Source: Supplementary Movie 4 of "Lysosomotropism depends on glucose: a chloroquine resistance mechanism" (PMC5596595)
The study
The authors use 4T1 mouse metastatic breast cancer cells to test how chloroquine (CQ), a weak base that accumulates in lysosomes, affects cells kept in different nutrient conditions.

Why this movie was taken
It belongs to a set of eight live-cell movies following morphology and growth during nutrient and CQ treatments. The conditions described are full-nutrient medium, serum-free medium, serum- and glucose-free medium, and serum- and amino-acid-free medium (EBSS), each with or without 25 µM CQ. Which of these this file shows is not stated in the caption available and is unsure. It is a single panel of greyscale, label-free images from an Incucyte Zoom at 37 °C and 5% CO2, with no fluorescent marker. Imaging is hourly; the printed clock runs from 0:00 to 23:00 (hours) in the frames used, within the 24 h treatment period. Scale bar 100 µm.

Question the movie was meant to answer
How do the shape, attachment and area coverage of 4T1 cells change, if at all, over about a day in the treatment condition filmed?

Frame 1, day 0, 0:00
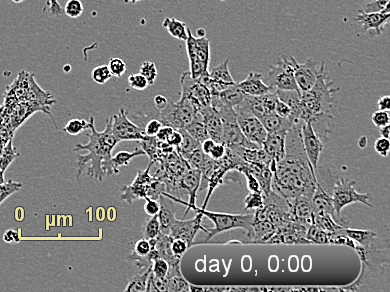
The 4T1 cells are mostly attached and spread at the start, forming a cohesive epithelial-like island with open substrate around it. Flattened cells inside the island show nuclei with dark nucleoli and abut their neighbours, while a few spindle-shaped cells stretch across gaps. Cells at the free margin hold the substrate through finger-like projections separated by concave edges. These could be advancing protrusions or attachments left by an edge that has pulled back, perhaps after the medium change; one frame cannot tell.

Spreading depends on integrin adhesions and actomyosin tension, and growth on imported glucose, amino acids and serum signals. When supply falls, cells generally lower mTORC1 activity and recycle their contents through autophagy, which ends in acidic lysosomes. Chloroquine becomes protonated and trapped there, impairing degradation and often swelling the compartment, so combining it with starvation could remove a fallback nutrient source. Which condition is filmed here is unknown.

Rounded, halo-bright cells lie singly or in small clusters, on and beside the island. They may be dividing, poorly attached or dying; the knobbly outlines of some suggest blebbing. Dark granules in many spread cells could be lysosomes, other vesicles or lipid droplets, unresolvable without a label. This mixed population is the baseline for later changes in attachment and coverage.

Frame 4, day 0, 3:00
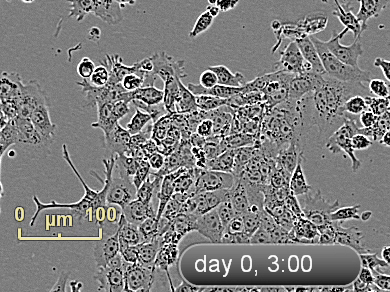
The 4T1 cells stay attached and actively rearrange over these three hours, so the treatment has not yet caused general detachment or stopped actin-driven movement. Cells around the large opening inside the island spread into it within the first hour and have covered it by 2:00, probably by lamellipodial crawling into free substrate. Elsewhere the margin gives way: cells between the tall outer column and the far flank draw back, leaving a deep concave bay at 2:00 while the column itself still stands. By 3:00 cells largely refill the bay and the column has come down by roughly 40 µm into a low, fan-edged front. The edge therefore both advances and retracts, which answers the question left open at the start.

Cells from a neighbouring group join the island's far flank. On the opposite side, a broad, ruffled cell narrows into long, thin arms, probably because contractility pulls in its body while distal adhesions hold.

Many rounded cells remain unspread. Granules persist, but no clear swelling marks lysosomal trapping of chloroquine, so the condition remains unidentified.

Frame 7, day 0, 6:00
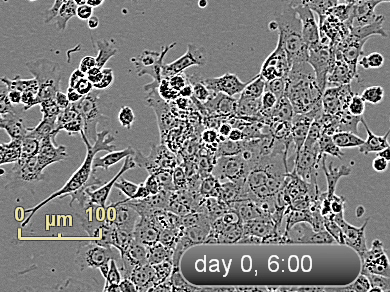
The 4T1 sheet is remodelling rather than detaching: junctions fail at one corner while cells crawl and regroup elsewhere. At 4:00 a wide gap opens behind the outer column, leaving its cells tied to the island by a thin, taut strand. By 5:00 that link is gone and the neighbouring group has a new flank, probably the column's cells, though hourly imaging cannot prove identity. Actomyosin tension and outward crawling probably overcame cadherin junctions there.

The upper margin forms a deep bay by 5:00, then cells largely bridge it by 6:00, so retraction remains reversible. Between the groups, spindle-shaped cells extend long processes, and one cell stands alone, rounded.

Rounded cells gather in clusters, suggesting they still adhere to one another. Inside the island, a smooth, compact cell about 22 µm wide at 4:00 is replaced at 5:00 by two touching bodies of about 12 µm in nearly the same place, the best candidate for a division so far; chromosomes are not resolved, and rounded neighbours could have moved in. Cells beside the gap look densely granular; their retracted, thicker bodies or accumulating vesicles could explain this, so it does not identify chloroquine.

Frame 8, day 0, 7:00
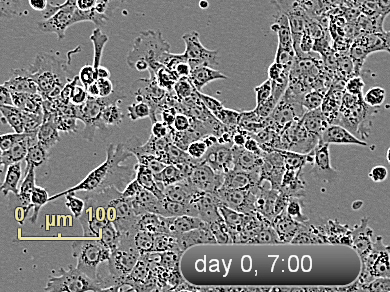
The 4T1 cells are still trading adhesion at one place for retraction at another, with no net collapse of the sheet. The upper bay, largely bridged at 6:00, reopens: the bridging cells give way and the new margin pulls into a smooth concave arc, as expected when actomyosin cables strain between the remaining adhesions. Beside it, a cell on the upper flank flattens into a broad, ruffled sheet, probably by Arp2/3-driven actin growth.

In the gap between groups, where several spindle cells lay, one polarised cell now spreads a wide lamella toward the island, its thin tail reaching a cell of the neighbouring group. The lone rounded cell has left its place. A small ruffled cell now at the island edge could be the same one attaching, but an hourly gap leaves this unproven.

On the island, small dark bodies line up beside a rounded cell; these could be blebs, apoptotic fragments or debris. Granules remain without clear vacuole swelling, so chloroquine is neither shown nor excluded.

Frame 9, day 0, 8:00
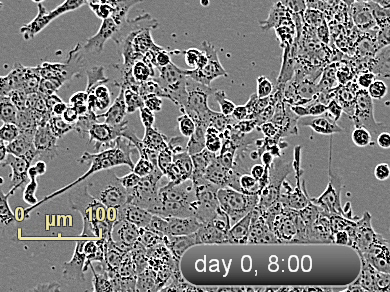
The 4T1 island is being pulled open from within while its flank knits onto the neighbouring group, so tension and adhesion are being redistributed rather than lost everywhere. A hole several tens of micrometres long exposes substrate where flattened cells lay an hour ago; a narrow string of cells borders one side and a rounded cell sits on the other. Contractile cells probably overcame local junctions or substrate adhesions, though a cell rounding up or leaving the sheet could also start such a gap. At the outer flank the sheet parts more widely, and a hair-thin strand across the space looks like a retraction fibre or a stretched cell-cell link.

Toward the neighbouring group, spread cells now bridge the former gap. The polarised cell's body has advanced to the island while its tail stays stretched behind, fitting front-led crawling with slow rear release.

One flat cell beside the hole contains two parallel dark bars, possibly separating chromosomes, but elongated nucleoli are an alternative. Rounded cells persist in clusters; their death is not established.

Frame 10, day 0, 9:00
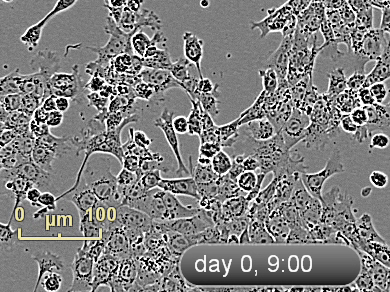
The internal hole in the 4T1 island widens abruptly to roughly 100 µm long: the narrow string of cells beside it fails, merging it with a smaller gap. Cells above draw back, while those below bunch into a granular clump. This fits recoil of a tissue under actomyosin load after its last links give way, although loss of substrate adhesion could do the same. The remaining borders are smooth arcs and one straight, taut edge, so tension persists around the opening.

A spindle-shaped cell now lies in the hole with a fanned front and a tail at the lower margin, probably crawling into free substrate. The neighbouring group has largely parted again, so the bridging at 8:00 was temporary; the polarised cell still holds its long tail.

At the outer flank the hair-thin strand is gone, and the cell at its base spreads a broad lamella; a new opening lies above. The suspected division yields no identifiable daughter pair. A different cell on the hole's outer side has rounded to about 22 µm with a bright edge and two dark bars inside, which would suit mitosis, though bunched granules could look alike. Local cohesion is falling while motility persists.

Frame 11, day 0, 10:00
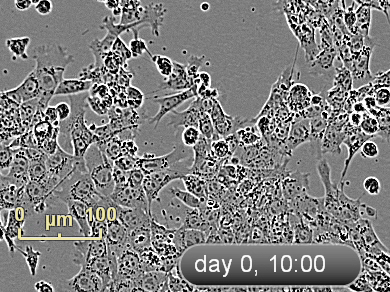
The 4T1 island keeps splitting where tension outruns adhesion, while cells elsewhere crawl back into the spaces. The broad upper border of the internal hole has given way, leaving two granular, rounded bodies joined by a thin process as its main link. Cells on one side have bunched up, and fine fibres across the gap are probably retraction fibres left as cell bodies withdrew. A forked spindle cell now projects from the opposite margin; it may be the earlier crawler reoriented, but hourly images cannot confirm that.

At the hole's lower border, a cell that held a taut edge now spreads a thin lamella inward, although another small opening has formed behind it. Toward the neighbouring group, spread and elongated cells bridge the gap again, and the polarised cell's thick tail is no longer distinguishable. At the outer flank, the cell column breaks apart, leaving a thin strand.

In the neighbouring group, one cell beside the rounded cluster now holds a phase-bright inclusion about 13 µm across, probably a large vacuole. Its origin is unknown, and a single cell does not show lysosomal swelling across the sheet. Rounded, granular cells could reflect contraction, vesicle build-up or stress; death and chloroquine exposure remain unproven.

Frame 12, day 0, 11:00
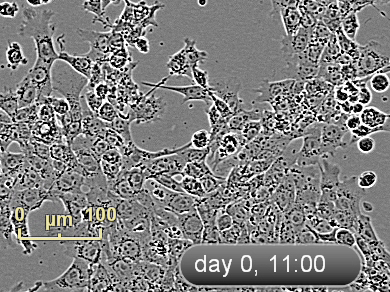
The 4T1 sheet shifts back toward spreading this hour, so the splitting at 9:00 and 10:00 was not the start of steady collapse. The internal hole persists, but its lower border becomes a smooth arc carried by a stretched cell that ends at a rounded one, suggesting actomyosin tension shared around the edge. The small opening behind that border has been largely covered. On the hole's inner flank, rounded, clumped cells flatten, and one granular cell extends a ruffled lamella into free substrate.

At the upper border, the granular cells detach from their former partner and now hold on by a thin, beaded process; the forked spindle cell stretches a long arm across the hole. At the outer flank, spreading cells rejoin the broken column and nearly fill the bay below it.

Much of the densely granular central island looks flatter and less granular. Cell compaction therefore probably explains part of that earlier texture, though a focus shift could contribute. The clusters of rounded cells on the far side remain, their fate unresolved.

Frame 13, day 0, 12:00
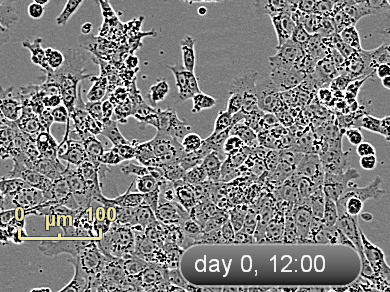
The 4T1 cells close much of the internal hole from below while its upper border breaks apart, so spreading and loss of cohesion proceed side by side. Flattened cells with visible nuclei now occupy substrate that lay bare an hour ago, probably drawn there by lamellipodial crawling and pulling on neighbours. They leave a small round-edged opening on one side; on the other, the former hole is now a bay open to the outside.

The cells of the upper border have lost their beaded link and long arm. They now form a short chain and a lone granular body cut off from the island, probably because contractility overcame their last junctions, though they remain attached to the substrate.

The advance has a cost: a new gap opens just behind the moving cells, crossed by a thin process, and another appears toward the neighbouring group. Tissue seems to be redistributed as much as added. One compact cell beside the new gap shows concentric outlines, most simply a nucleus with a large nucleolus. The phase-bright inclusion in a neighbouring-group cell persists but is smaller, about 9 µm; still seen in one cell only, it does not identify chloroquine.

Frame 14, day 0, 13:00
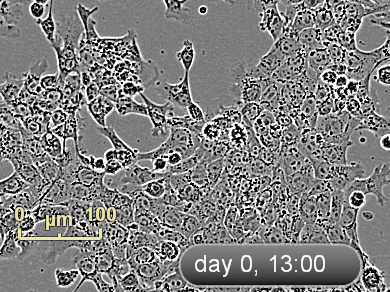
The 4T1 cells exchange one gap for another: a broad, thin lamella closes the opening behind the advancing cells, while the sheet parts just above it. The lamella's smooth, rounded front, with a nucleated body behind, fits actin-driven crawling into free substrate. Between the neighbouring group and the island, flattened cells give way to a long new hole, separated from the enlarged older opening by one stretched spindle cell. At its foot, compact granular cells bunch together, probably because contractility drew their bodies in; rounding from stress is also possible.

The stranded upper chain regains contact with the island, so its separation was reversible. A spindle cell, perhaps the former lone granular body, now reaches between the groups and ends in a ruffled, fingered front. Beside it, the granular column spreads a wide lamella.

The phase-bright inclusion in the neighbouring-group cell has shrunk to about 7 µm, and a nucleus is now visible beside it, so this cell is probably losing the vacuole rather than dying of it. Motility and adhesion remain robust at 13 hours.

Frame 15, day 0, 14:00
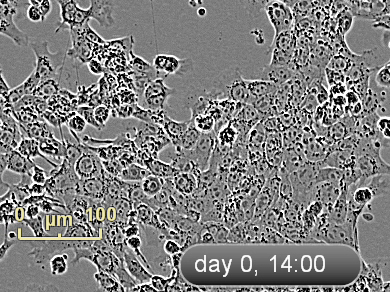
The 4T1 cells close most of the gap between the two groups this hour, and crawling and contraction both seem to contribute. Flattened, nucleated island cells now cover much of the large opening, leaving a slit with an elongated process along its lower side and a small, smooth-edged hole. The upper chain swings roughly 20-30 µm toward the granular column. Its paired nuclei help identify it, and the end cell rounds up with fine fibres on its trailing side, probably retraction fibres from substrate it has just left. A hair-thin strand also tethers this cell across the bare substrate.

The cost appears elsewhere. The column loses its wide lamella and compacts, fine strands cross a widening gap behind it, and a new opening tears through flat cells at the island's lower edge. On the outer flank, spreading cells largely fill a bay.

The two dark rounded bodies beside the old gap are gone; they may have flattened, moved or detached. The column's granularity rises as it compacts, again weakening texture as evidence for chloroquine.

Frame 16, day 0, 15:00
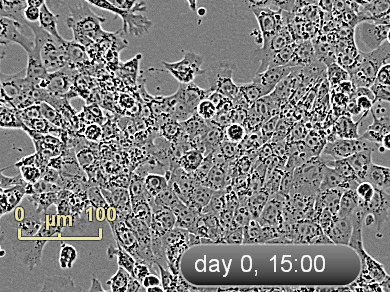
The 4T1 cells join the two groups into one nearly continuous sheet, the strongest gain in cohesion so far. Flat, nucleated cells cover the slit between them, and spreading also fills most of the space behind the granular column, leaving a small angular hole. The column's cells flatten as they join, so lamellipodial spreading and renewed cell-cell contact probably both contribute. At the lower island edge, flat cells close the tear seen at 14:00.

The rounded end cell of the upper chain apparently loses its long tether, moves about 25 µm toward the island and becomes angular. Its fanned front and thin trailing arm suggest polarised crawling, with a smooth concave bay left behind.

Cohesion gives way on the neighbouring group's far flank, where cells draw back around a new arc-edged opening and thin out below it. Inside the island, a granular cell rounds into a bright-edged sphere; mitotic entry or stress could explain this. Attachment and motility clearly persist at 15 hours, with no clear vacuole swelling.

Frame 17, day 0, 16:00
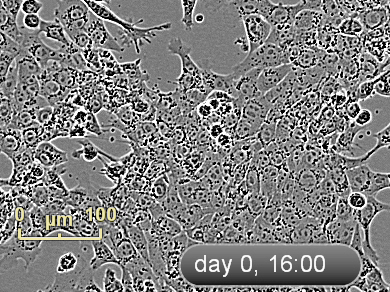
The 4T1 cells tear apart the junction between the two groups, so the near-continuous sheet of 15:00 did not last. A hole roughly 100 µm across replaces flat, nucleated cells, while cells on both sides bunch into dense granular edges. This speed fits recoil after a few overloaded contacts fail, though lost substrate adhesion could contribute. One granular, rounded cell remains in the hole, held by stretched arms to clumped island cells, so some links outlasted the split.

Elsewhere cells gain ground: the neighbouring group covers one far-flank opening and shrinks another. The upper chain's end cell rejoins the island and extends a tapered, ruffled-tipped protrusion into the bay. Nearby, a spindle cell's broad fan collapses into thin branched arms.

Near the bright-edged sphere's former place lie two smaller, round, touching bodies, possibly daughters, although a growing cluster of rounded cells beside them makes fragmentation or regrouping possible. Despite the new hole, bare substrate does not increase across the visible field, so adhesion is redistributed again, not generally lost.

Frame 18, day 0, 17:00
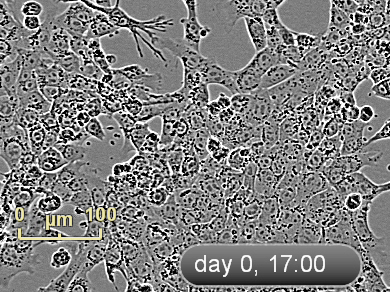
The 4T1 island loses its remaining link across the hole opened at 16:00: the suspended granular cell and its stretched arms are gone, leaving bare substrate with small remnants. A compact granular clump now sits on the island-side margin, so the cell was probably reeled in by actomyosin contraction once its far attachments failed, though detachment is possible.

The strip between this hole and the upper bay is under strain. A triangular gap opens in it, straight, taut processes cross beside it, and the bay deepens into a smooth arc. Another large arc-edged opening replaces flat cells at the island's upper border.

Crawling continues: a neighbouring-group cell spreads a ruffled lamella into the bay, and the island's fanned protrusion meets a cell above, dividing the bay. The possible daughters of 16:00 remain paired and granular rather than spreading, which weakens the division reading. Cohesion falls locally this hour, but motility persists.

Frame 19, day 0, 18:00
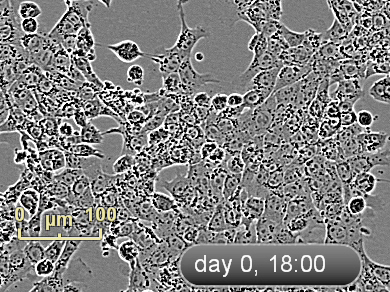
The 4T1 cells lose contacts along the upper bay while crawling back across the hole opened at 16:00, but this time losses outweigh gains: bare substrate rises from about 11% to 16% of the visible field, the largest hourly setback so far. The spindle cell's branched arms vanish, and a compact, granular cell now hangs in the bay between hair-thin strands at both poles. It is probably that cell, drawn in by actomyosin while its ends stay anchored, though hourly images cannot prove it. Below it sits a detached-looking sphere with small knobs, perhaps blebs; it could be dying or merely unattached. The ruffled lamella that entered the bay at 17:00 has given way to a beaded, granular edge.

On the bay's island side, a bridge of flat cells fails, deepening the bay and leaving small rounded cells on its new rim; the separate arc-edged opening seen at 17:00 does not deepen. Meanwhile, neighbouring-group cells send pointed fronts into the older hole, and one process spans it. The triangular gap closes, but an opening roughly 40 µm wide appears in the island near the granular clump. Motility persists, with no clear vacuole swelling.

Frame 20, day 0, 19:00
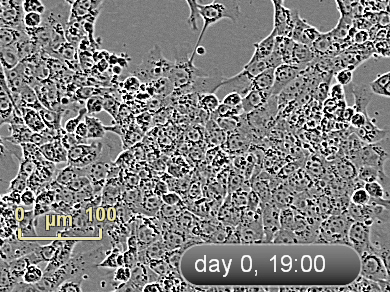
The 4T1 island fills its internal gaps this hour while the bridge dividing the upper bay fails, so cohesion rises inside the sheet and falls at its margin. Flat, nucleated cells cover the opening beside the former granular clump and another near the island's lower edge, probably by lamellipodial spreading.

In the bay, the bridging cell's body shifts away from the island but stays tied by a long, straight tail, suggesting forward pull with slow rear release. Broad, thin lamellae from the island spread into the space behind it.

The suspended granular cell and knobby sphere have left their places. A cluster of small, dark round bodies now lies on the neighbouring group's rim, with a granular sphere nearby; the cells may have been reeled in or moved, but fragmentation of dying cells is a real alternative.

In the older hole, pointed fronts give way to compact cell bodies, and it stays open. Along the outer flank, cells form a rounded, knobbly chain beside an enlarged gap. Local losses still coexist with strong motility.

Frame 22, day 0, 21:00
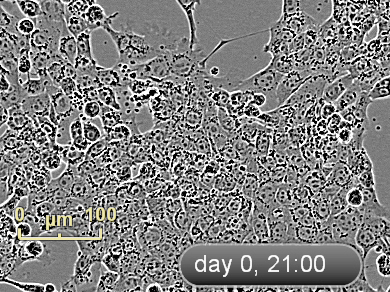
The 4T1 cells regain ground along the island's outer flank and upper bay, while another contact fails near the lower edge, so adhesion is still being redistributed. At the flank, the knobbly chain flattens into a continuous smooth margin and meets the previously separate cell, probably by lamellipodial spreading and renewed cadherin contact.

In the upper bay, the bridging cell's body reaches the far margin by 20:00. A thin process with a thickened node still spans the space at 21:00, supporting forward pull with slow rear release. Flat, nucleated cells occupy the island's former lamellae, and contact with the neighbouring group encloses an oval gap.

The older hole first shifts sideways as cells cover one side, then shrinks around a compact cluster, while another opens nearby. The lower opening widens to nearly 100 µm after 20:00, probably through contraction or lost substrate adhesion. Scattered round bodies may be fragments of dying cells, but the dark cluster's fate remains unproven.

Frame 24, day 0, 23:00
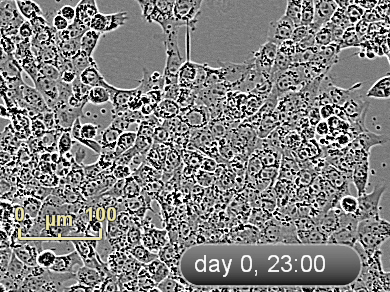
The 4T1 cells end the day still tearing and resealing contacts, with the sheet attached and covering nearly nine tenths of the visible field. The largest loss is at the upper bay: the oval gap about 50 µm long at 21:00 swells to a smooth, round opening of about 80 µm at 22:00. A long stretched arm bordering it then fails, its probable owner retracts to a rounded body with finger-like fibres, and the opening breaks through to the outside. A straight strand tethers another cell nearby, indicating tension.

The older hole and its neighbour merge by 22:00, isolating an ovoid cell. By 23:00 surrounding cells have spread back, leaving two rounded openings divided by a thin spindle cell, with a faint lamella in one. Spreading cells also cover most of the large lower opening, while a rectangular gap that opens in the island at 22:00 shrinks to a slit. At the outer flank, a new opening loses its spanning process, leaving a spindle cell separated.

Dark granules now ring many pale nuclei, and the cells carry roughly 1.7 times as many per unit covered area as at the start. Vesicle or lysosome build-up, from starvation or chloroquine, is possible, but crowding and thicker cells could contribute. Persistent rounded clusters suggest some stress or death, unproven; sustained motility argues against general collapse.

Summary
The 4T1 cells behave as a motile, loosely cohesive epithelial sheet in which outward crawling and, probably, actomyosin tension compete with cell-cell and substrate adhesion. At 0:00 spread cells form an island with much bare substrate and many rounded cells around it. By 2:00 they cover an internal opening, but from 8:00 to 10:00 another tears and widens to about 100 µm as contacts fail. From 11:00 cells spread back, and by 15:00 the island and neighbouring group are almost continuous. That junction tears at 16:00, then partly reseals through 23:00, when two smaller openings remain there and a larger one, about 80 µm or more, has opened at the upper bay.

Beneath this turnover there is a net gain in covered area. Spreading, cells entering from outside and proliferation could all contribute; a few rounded cells followed by touching pairs (4:00-5:00, 15:00-16:00) are division candidates, none proven. The cells also become steadily more granular, ending with dark granules ringing many nuclei. A large phase-bright vacuole is clear in one cell from 10:00 to 13:00, shrinking from about 13 to 7 µm, but no widespread vacuole swelling appears. Rounded cells persist, with death unproven.

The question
The cells stay attached, alternate between flat, spindle and rounded shapes, and cover more area. Coverage, estimated from image texture, rises from about half the visible field at 0:00 to about 75% by 9:00, 80% by 13:00 and nearly 90% by 16:00-17:00. The tears of 8:00-10:00 only stall the gain; at 18:00 bare substrate rises from about 11% to 16%, then recovers, and coverage ends near 88%.

The movie answers the descriptive question clearly for this field. It answers the treatment question only partly. Companion films, also without stated conditions, range from steady spreading (Movies 1, 2 and 3) to a sheet that retracts after about 10 h (Movie 8) and one that rounds into granular clumps by 23:00 (Movie 5). This field belongs with the spreading ones in coverage, which fits a condition that supports growth or is tolerated for a day. Its granularity rises more strongly than in Movies 1 and 2 over the same time, but without a named medium or a lysosomal marker this cannot show the effect of starvation or chloroquine.

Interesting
First, the sheet repeatedly tears and reseals within hours (8:00-12:00, 15:00-23:00). Contractility may exceed junction strength while motility repairs the damage. The behaviour is certain, the mechanism only probable. Blebbistatin, labelled E-cadherin and laser cutting of taut borders, with imaging every few minutes, would test it.

Second, the density of dark granules in covered areas rises about 1.7-fold over the day while cell-free substrate keeps the same contrast. Vesicles or lysosomes could be accumulating; in retinal epithelial cells, a higher chloroquine dose gives larger, visible vacuoles within 6 h [PMC9714852], which is not the pattern here. Crowding and thicker cells are alternatives, and nuclei do look more crowded late. The rise is clear, its cause uncertain. LysoTracker or LAMP labelling, an LC3 flux assay, and H2B tracking with EdU to follow cell number would separate them.

Third, rounded cells cluster on or within the sheet at 8:00, 13:00, 17:00 and 23:00, though membership cannot be tracked. They could be weakly attached survivors, mitotic cells or dying cells being extruded. The clustering is clear, the fate uncertain. Live caspase-3/7 and membrane-integrity dyes, a mitotic marker and replating of collected round cells would distinguish these.

